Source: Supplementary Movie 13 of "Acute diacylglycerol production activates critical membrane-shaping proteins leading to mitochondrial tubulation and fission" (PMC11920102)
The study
The authors change the lipids of the outer mitochondrial membrane (OMM) in living cells and test how this affects mitochondrial shape and membrane-shaping proteins, including the BAR-domain protein endophilin B1 (EndoB1).

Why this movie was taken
It is a rerouting test of EndoB1 without the lipid-modifying enzyme used elsewhere in the study. Live HEK293A cells express an OMM-anchored FRB (magenta, marks mitochondria), EndoB1 fused to FKBP and mRFP (shown in white/grey), and a second EndoB1 tagged with mEGFP but without FKBP (green). Rapamycin (100 nM in the study's other rerouting experiments) makes FKBP bind FRB; the green EndoB1 has no FKBP for rapamycin to act on. Confocal imaging. Four panels: top left EndoB1-FKBP, top right OMM-FRB, bottom left EndoB1, bottom right overlay of OMM-FRB and EndoB1. Labelled + Rapamycin, 0–10 min; 41 time points, 15 s apart, played at 7 frames/s. Scale bar 10 µm.

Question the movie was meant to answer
After rapamycin, where is each form of EndoB1 found over time, and does the shape or arrangement of the mitochondria change or stay the same?

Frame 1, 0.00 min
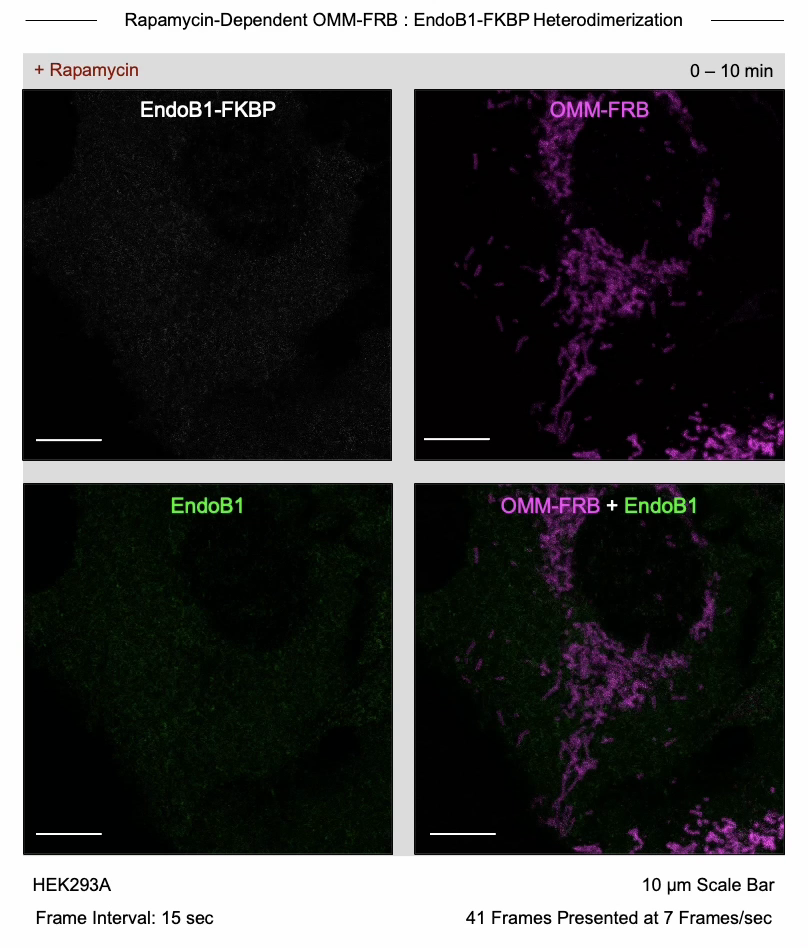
Endophilin B1 is a mainly cytosolic N-BAR protein; in other work it forms crescent-shaped dimers that bind membranes through the BAR surface and amphipathic helices, and at high density bend them into tubules. In these HEK293A cells, rapamycin should bridge EndoB1-FKBP to FRB on the mitochondrial outer membrane, forcing the protein onto that surface without changing its lipids. The mEGFP-EndoB1 has no FKBP, so it can reach mitochondria only indirectly, probably by dimerizing or assembling with the tethered copies, or by binding the membrane itself. The experiment therefore asks two things: whether tethered EndoB1 brings untethered EndoB1 with it, and whether concentrating it there is enough to remodel mitochondria.

At the start, neither form has gathered on mitochondria. Both EndoB1 pools are faint and finely dispersed through the cytoplasm, weaker over the nucleus, and neither traces the organelles marked by OMM-FRB; in the overlay the mitochondria show the FRB signal alone. Rapamycin is labelled as present, but bridging has not yet produced visible recruitment. The mitochondria are short rods and some longer tubules, crowded beside the nucleus, with a strand reaching away from it and single rods in the periphery. This is the baseline for judging any later clustering or change of shape.

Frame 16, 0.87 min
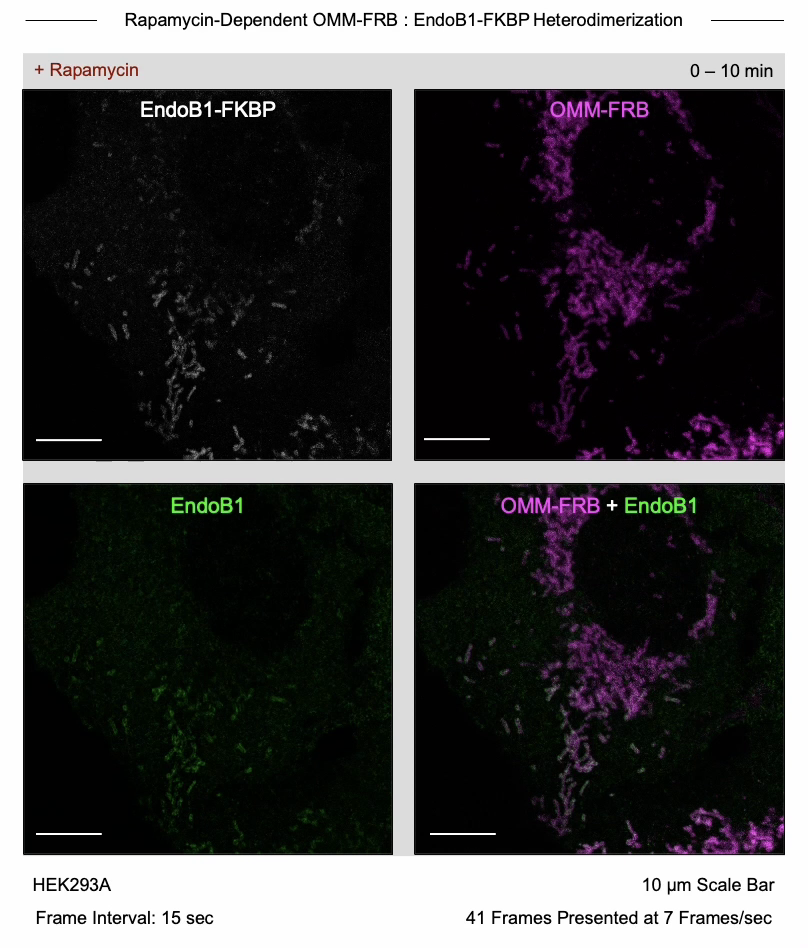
EndoB1-FKBP has begun docking on the outer membrane, and untethered EndoB1 arrives with it. Through about 0.7 min both pools stay dispersed; by 0.87 min both trace mitochondrial rods. This abrupt onset fits rapamycin reaching the cytosol and capturing a freely diffusing protein within one or two frame intervals.

Because mEGFP-EndoB1 cannot bind FRB, its simultaneous appearance on the same mitochondria suggests it is carried along, probably in mixed dimers already formed in the cytosol. Assembly onto tethered copies or direct membrane binding could also contribute.

Recruitment is uneven: peripheral rods and the strand leading away from the nucleus are clearly labelled, while the crowded perinuclear mitochondria still show mainly FRB. Isolated mitochondria may draw on more cytosolic EndoB1 per unit of membrane, though a line-by-line scan during rapid recruitment could exaggerate the difference. The mitochondria remain rods and tubules, with only small positional shifts, so early docking has not visibly remodelled them.

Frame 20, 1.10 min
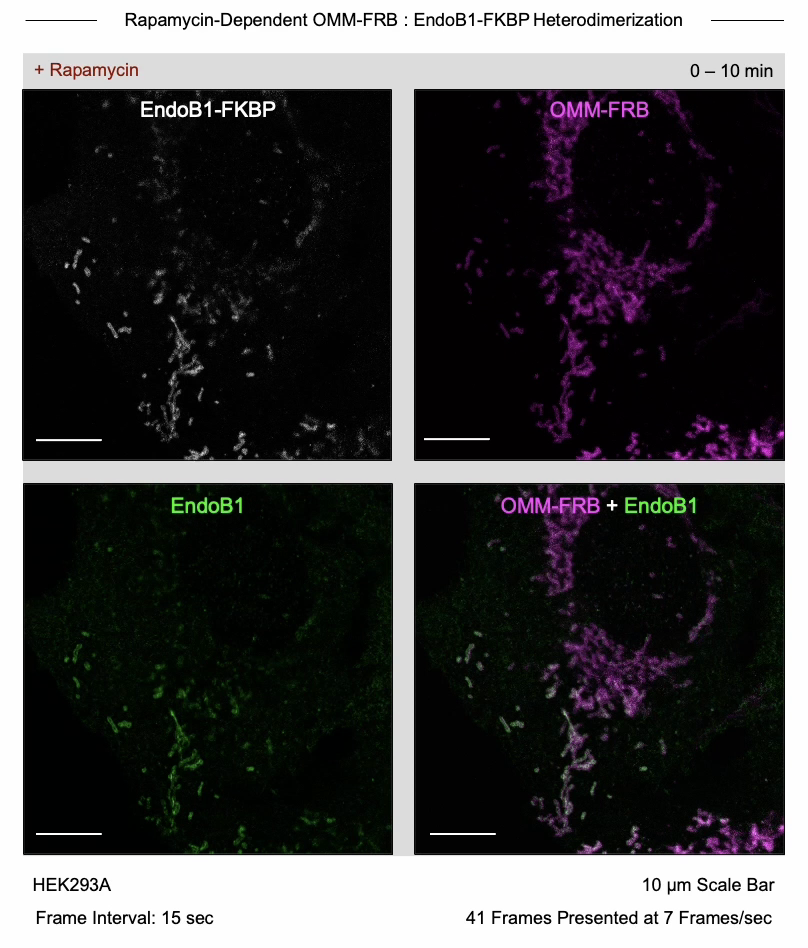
Rapamycin bridging is now emptying the cytosolic EndoB1-FKBP pool onto the outer membrane. Within about one 15 s interval, its cytoplasmic haze has largely faded while the peripheral rods and the strand leading away from the nucleus stand out more strongly. Untethered EndoB1 gains on the same mitochondria but keeps more cytosolic haze, as expected if only the fraction associated with FKBP-tagged copies is carried along.

Recruitment has started to reach the perinuclear mitochondria, including the arc beside the nucleus, but they still carry little EndoB1 for their abundant FRB. Peripheral rods level with that cluster are already bright, so scan timing alone no longer explains the unevenness. Probably the limited protein is captured first by exposed mitochondria and spread thinly among crowded FRB sites.

The strand is starting to change shape. Before docking it was a loose bundle of slender, partly parallel tubules, and that arrangement was steady; now the tubules draw together into fewer, thicker ones, and their upper end tapers to a slender tip toward the network. The total length of tubule traced by FRB there falls from about 50 to 40 µm. The change begins as the coat builds, so EndoB1 may be causing it, though one interval cannot exclude ordinary movement. The peripheral rods are still separate.

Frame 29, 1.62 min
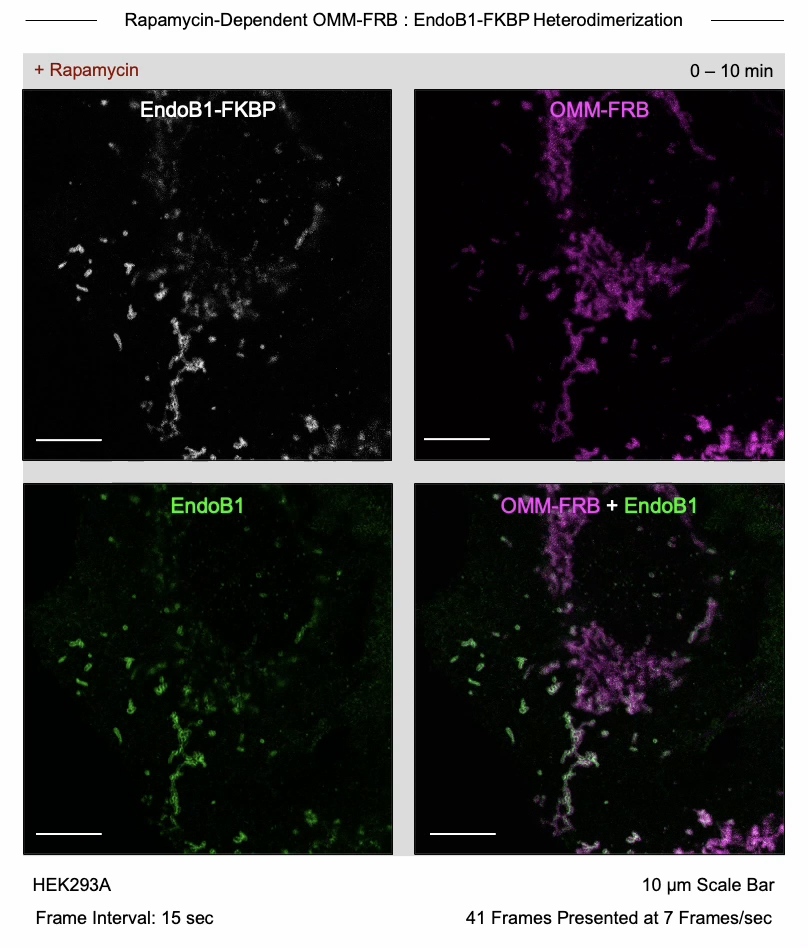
The mitochondria are being remodelled as the outer membrane captures nearly all the visible cytosolic EndoB1-FKBP. Its haze is almost gone, and most of the draining came early in the interval, so bridging appears to be slowing as free protein runs out. Untethered EndoB1 keeps accumulating on the same mitochondria, outlining some as hollow profiles, which fits coating of their surface. Its remaining haze is probably EndoB1 not paired with a tagged copy.

The strand's parallel tubules collapse into one thicker, branched body with small closed loops, and the length of tubule FRB traces there falls to about 30 µm from about 50 µm before docking. Its slender tip shortens to a blunter end. A rod beside it balloons into a bulb with a tail, and the tubules along the network's near edge gather into lobes. In the FRB-rich cell at the field's lower edge, slender tubules also ball up, so a second recruited cell changes at the same time. Tubules had been steady before docking, which makes EndoB1 the likely trigger. Each EndoB1-FKBP dimer carries two FKBP tags, so it could perhaps tie two FRB-bearing surfaces together; bending by the BAR coat is another possibility.

Peripheral rods have weak FRB yet strong EndoB1, whereas the FRB-rich network stays sparsely coated. Anchor number therefore does not set loading; access to a limited protein supply probably does.

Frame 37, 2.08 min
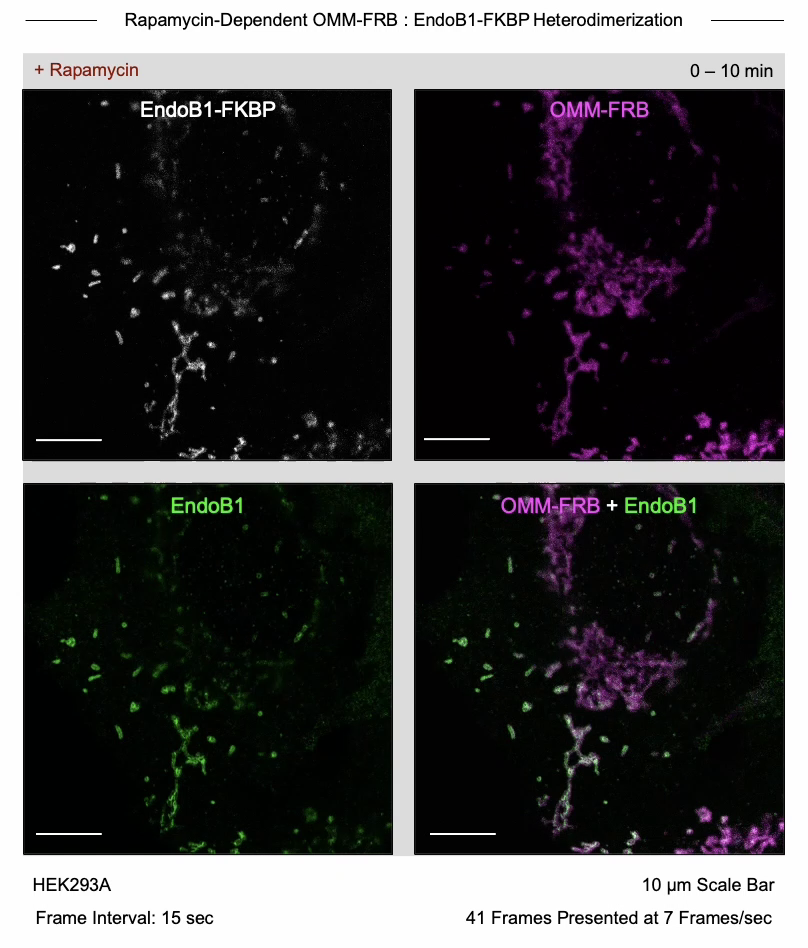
Both EndoB1 pools now sit mainly on mitochondria, and recruitment is approaching a plateau. EndoB1-FKBP changes little, its cytosolic supply being nearly spent, while the remaining haze of untethered EndoB1 thins further. That slower loss suggests mEGFP-EndoB1 can keep joining through exchange of dimer partners or assembly onto the tethered coat, though direct membrane binding remains possible. Diffuse mEGFP-EndoB1 persists beyond the nuclear arc, where little FRB or EndoB1-FKBP is visible; this is probably a neighbouring cell with too little of the rerouting pair.

Peripheral rods and the strand keep the strongest coat, seen as hollow outlines. The perinuclear network remains sparsely covered, consistent with limited supply rather than continued filling of FRB sites.

Remodelling continues under this nearly complete coat. The strand withdraws from the network: the tubules that lay between them are gone, leaving a clear gap, and the strand stands alone as a forked body with a closed loop. The bulb beside it takes in its tail and becomes a compact ball. The network's lower tubules are now swollen lobes, and fewer free ends reach out from it. The separate bodies in the left periphery begin to decline, from about 13 to 9. Focal drift could hide some of them, but not merge and thicken tubules in the same plane.

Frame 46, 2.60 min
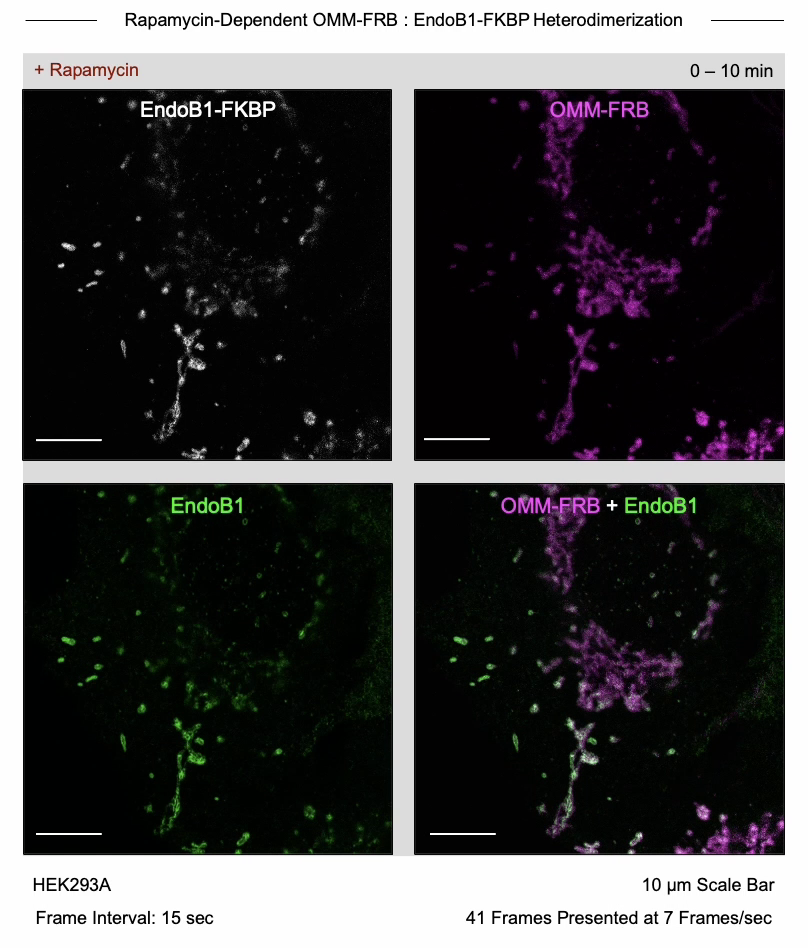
Recruitment has nearly levelled off: both EndoB1 forms stay on the same mitochondria, with little further brightening and no visible return of haze. The tethered coat therefore appears stable over this half minute, and untethered EndoB1 is retained with it. That retention fits lasting association with tagged copies, although individual molecules could still be exchanging unseen. The neighbouring cell's EndoB1 remains diffuse, so the protein is not leaving the cytosol everywhere in the field once rapamycin is present.

The perinuclear network remains sparsely coated despite its abundant FRB. Its loading has not caught up with the peripheral rods, so coated mitochondria are not obviously passing EndoB1 on to the free anchor sites.

With the coat steady, mitochondria go on compacting. The strand keeps its forked end and long axis, but its loop narrows and its side branch becomes a short, thick bar. The detached ball beside it stays compact. Separate bodies in the left periphery dwindle to about eight, while several of those left are plumper. Rods leaving focus would lower the count but would not thicken the strand's branches, so consolidation is probably part of it.

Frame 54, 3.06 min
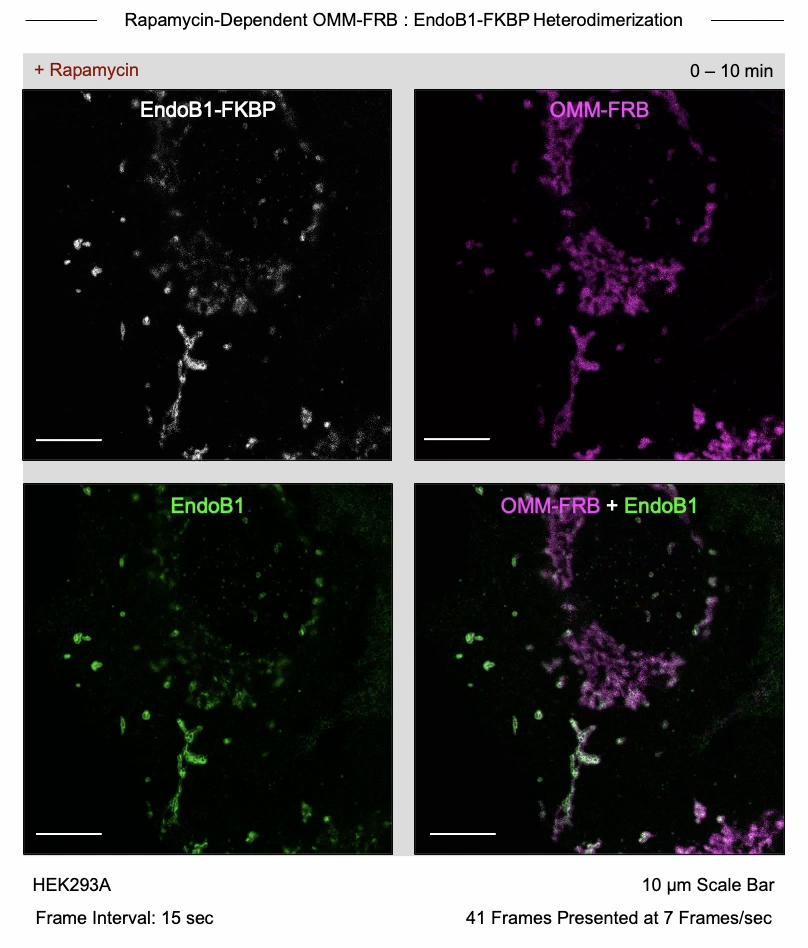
Heavily coated peripheral mitochondria are joining together while the EndoB1 coat stays on the outer membrane. Two rods first meet end to end in a V, and one acquisition later they form a single compact body; nearby, a larger body comes into contact with a smaller one. Separate bodies in this part of the cell fall from about eight to six. Both EndoB1 forms and the weak FRB move with them, so whole organelles are coming together, not just protein. EndoB1-FKBP dimers carrying two tags could perhaps bridge FRB on facing mitochondria, or the BAR coat could make surfaces adhere. True fusion cannot be told from tight apposition here, and some bodies may simply have left the focal plane, because total peripheral FRB also falls.

The strand's side branch extends again as a straight, blunt bar, so its change in length is reversible, but it stays much thicker than the slender tubules present before docking. The sparsely coated perinuclear network keeps its position and its compacted, lobed outline, and the neighbouring cell's untethered EndoB1 stays diffuse.

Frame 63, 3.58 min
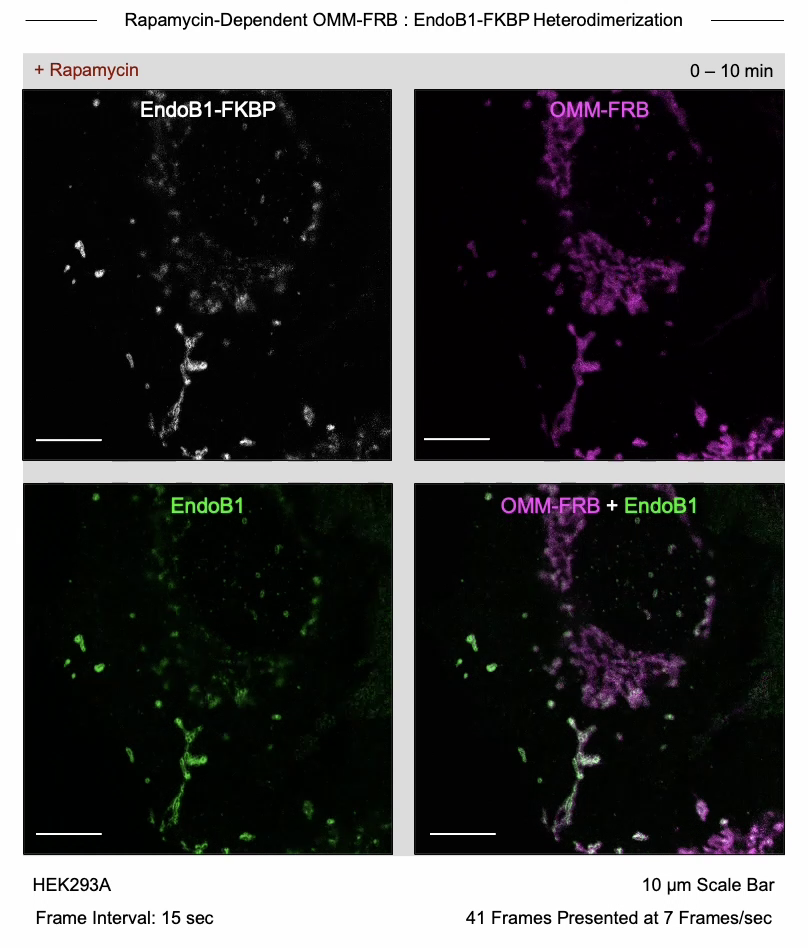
The joined peripheral mitochondria stay joined under a steady EndoB1 coat. The large body and the small neighbour it had touched become one rod with a swollen end by 3.35 min, which has turned more upright by 3.58 min, while the body formed from the V stays single and compact. About five separate bodies remain here, against a dozen before recruitment. Turning and tilt change how each looks from one acquisition to the next, but neither explains why contacts persist once made. Adhesion between coated surfaces therefore remains a good possibility. Both EndoB1 forms travel with these organelles and neither returns visibly to the cytosol.

The strand keeps its fork, blunt side branch and finely outlined lower end. One fork arm ends in a bright bead on a narrow neck, but a slight tilt could produce this, so it is not evidence of fission. The sparsely coated perinuclear network and nuclear arc change little in this half minute. The fast phase of remodelling in the strand and network followed docking within about a minute and is now slowing, while the altered arrangement persists.

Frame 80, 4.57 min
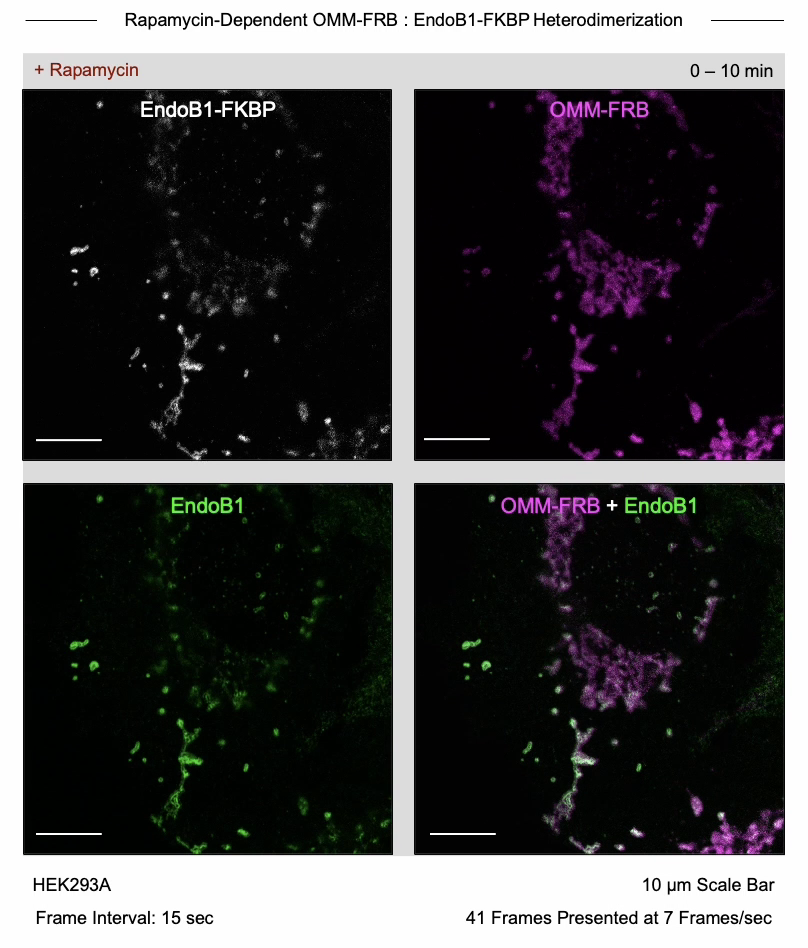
The EndoB1 coat holds at its plateau on fewer, larger peripheral mitochondria, which go on moving. Both forms stay on the same organelles with no visible return of cytosolic haze, so untethered EndoB1 has now been retained for more than two minutes. The largest peripheral rod leans over and extends by about 3.9 min, looks compact and notched around 4.2–4.4 min, then lies nearly crosswise. Turning or tilt can explain these reversible changes, but the two parts it was built from do not come apart. Only about four separate bodies remain in this part of the cell, so the earlier joining has not been undone.

The strand keeps its fork and thick side branch. At its far end, slender loops that were distinct at about 2 min have closed up: FRB now fills a broad patch, with EndoB1 picking out a small mesh of outlines within it. Tubules drawing together side by side would give this appearance, though overlap in the focal plane could add to it. No EndoB1-rich tubules grow from the mesh. The perinuclear network shows only small edge shifts and remains sparsely coated, and the neighbouring cell's untethered EndoB1 stays diffuse without a clear change in level.

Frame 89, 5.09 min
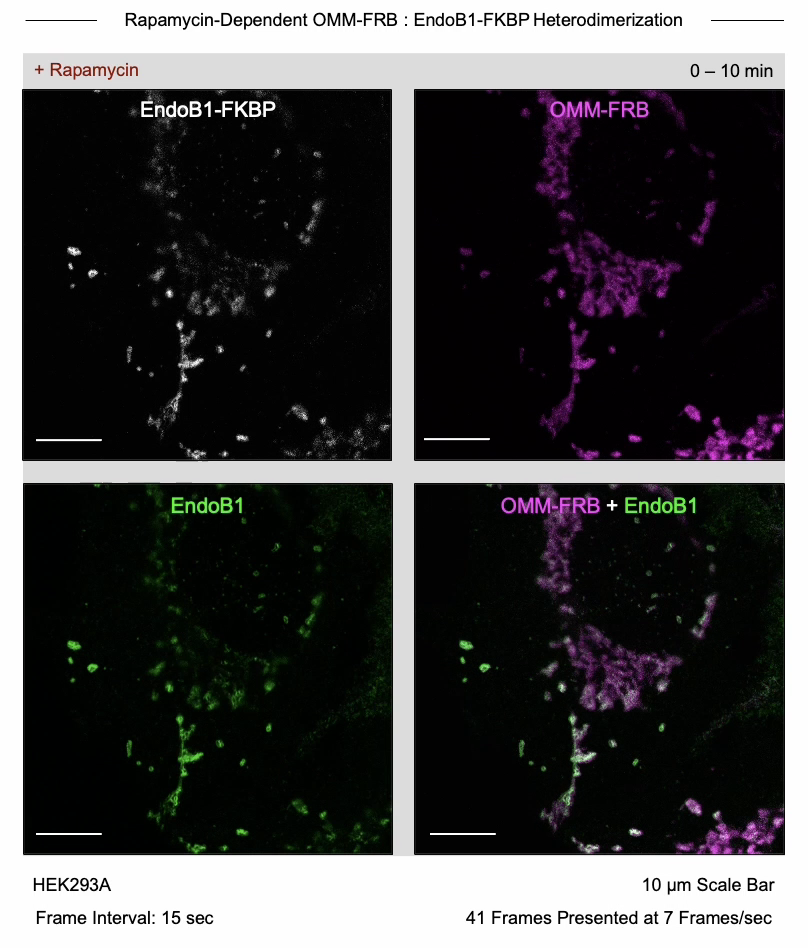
The EndoB1 coat stays locked on the outer membrane at about the midpoint of the recording, with both forms on the same mitochondria and no visible return of either to the cytosol. The coated mitochondria remain mobile: the largest peripheral rod has become compact again, while a smaller rod beside the strand first contracts into a short, angular body and then appears as an upright rod. Such opposite, reversible changes under the same coat fit turning or tilting through the focal plane. The number of peripheral bodies, in contrast, does not recover: it has settled at about four, and none visibly divides back into the rods that joined.

The strand keeps its fork, but its side branch tips obliquely and its looped far end narrows. The mesh seen at 4.57 min has therefore not grown, which weakens the case for ongoing membrane tubulation there. Small gaps open between lobes at the network's lower edge while its tubules stay packed close together, so it is breaking into clumps rather than spreading back into separate tubules. Its position and sparse coat are unchanged, and the neighbouring cell's untethered EndoB1 remains diffuse.

